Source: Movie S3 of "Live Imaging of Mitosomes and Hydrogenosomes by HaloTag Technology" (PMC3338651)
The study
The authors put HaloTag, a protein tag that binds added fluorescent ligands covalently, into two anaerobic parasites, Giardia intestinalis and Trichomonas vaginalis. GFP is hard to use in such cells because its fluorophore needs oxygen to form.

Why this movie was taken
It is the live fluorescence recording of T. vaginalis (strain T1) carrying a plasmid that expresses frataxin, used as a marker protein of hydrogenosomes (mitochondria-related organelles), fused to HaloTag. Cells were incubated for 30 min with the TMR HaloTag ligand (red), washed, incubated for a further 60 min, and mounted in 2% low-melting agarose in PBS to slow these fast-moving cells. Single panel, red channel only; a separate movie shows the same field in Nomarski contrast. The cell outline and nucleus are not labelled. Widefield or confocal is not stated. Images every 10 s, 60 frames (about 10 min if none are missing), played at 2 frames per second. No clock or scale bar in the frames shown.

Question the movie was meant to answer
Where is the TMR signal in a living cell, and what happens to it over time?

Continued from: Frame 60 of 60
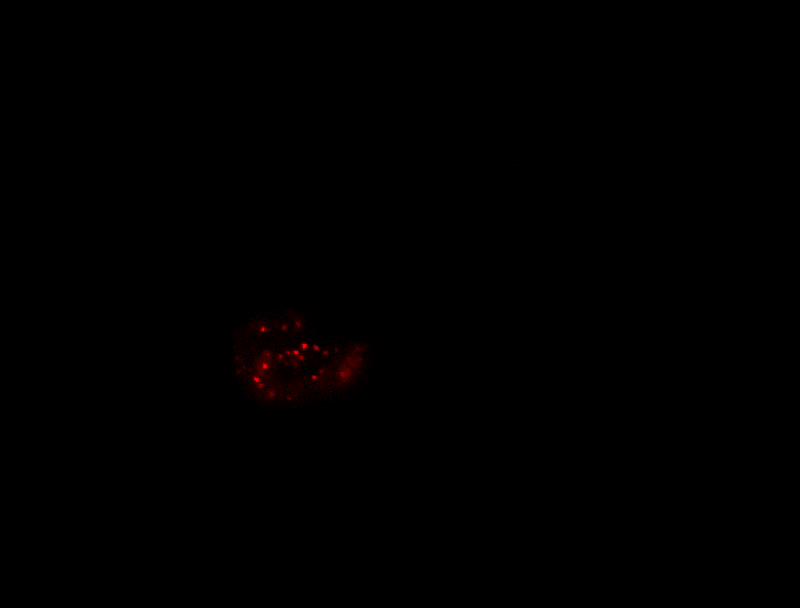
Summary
*Trichomonas vaginalis* makes ATP without oxygen in hydrogenosomes, and in other work frataxin supports their iron-sulfur cluster assembly. Here the frataxin-HaloTag fusion marks two to three dozen separate puncta at the start, with a hazy central band and a diffuse patch at one end. From about 20 s the cell repeatedly displaces a row of hydrogenosomes on one side, outward and back by roughly a tenth of the cell's length, with pauses, while the opposite flank mostly drifts as a unit. The companion Nomarski movie shows the undulating membrane on the mobile side, flexing throughout, and a smooth oval body, probably the nucleus, in the dim region that opens beneath the row. Flagellar or membrane beating could drive the swings, but 10 s sampling misses the beat and the row's position shows no frame-by-frame match to the membrane's shape. All puncta blur at 90 s and are sharp again at 100 s; the cell stays sharp and intact in Nomarski, so the fluorescence lost focus and probably returned at another depth, with about a third fewer puncta sharp. The row is outward again near 190, 220, 240, 310–320, 340, 390–400 and 450–470 s, then makes only smaller swings. Near the end it resolves into a chain of puncta beside a second, fainter line. The cell's total signal falls steadily to about a third by 590 s, most likely through bleaching, though some real loss cannot be excluded.

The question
The movie answers this partly. The TMR signal is most concentrated in discrete puncta, as expected for hydrogenosomes (frames 1, 5, 37 and 60), with much additional haze and a diffuse end patch. Over about 10 min the puncta persist and move, mostly carried together as the cell's contents deform, with small independent slips. Frames 9–11 show that they survive an apparent loss of signal. No clear fusion, division or leakage is seen, and as the signal fades the puncta keep a growing share of it, the opposite of what release into the cytosol would give; clipping at both ends of the display makes this only a rough measure. The movie does not prove that the puncta are hydrogenosomes, because there is no second marker, nor that the fusion is inside the matrix. Slow protein loss and directed transport cannot be measured with changing focus, bleaching and one image per 10 s.

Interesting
1. The row returns to similar positions after large swings while the other flank barely deforms (frames 17–53). The mobile side is the one bearing the undulating membrane in the Nomarski movie, so the row may lie along the costa that supports that membrane. I am sure of the asymmetry and the membrane's position, but not of the cause. Simultaneous imaging at tens of frames per second, with labelled flagella and costa, would test this.

2. Strain is graded beside the row: two hydrogenosomes between it and the end patch spread when the row is out and close when it is in (frames 32–37 and 46–51). On the steadier flank one bright hydrogenosome approaches its neighbouring cluster by about 40% over the movie, with partial rebounds. My confidence in the movements is good, and in loose tethering as the reason only moderate. Fast volumetric tracking with labelled cytoskeleton, plus electron tomography, could separate tethering, flow and transport.

3. The end patch stays partly diffuse and only sometimes shows lumps (frames 1, 11, 17 and 60). In Nomarski it lies against coarse refractile granules at that end of the cell, next to thin projections that could be flagella or the axostyle tip. It could be crowded hydrogenosomes, unimported fusion, ligand retained in a vacuole, or autofluorescence of the granules. My confidence in any one is low. A second hydrogenosome marker, unlabelled cells, ligand-only cells without HaloTag, and fractionation with protease protection would separate them.

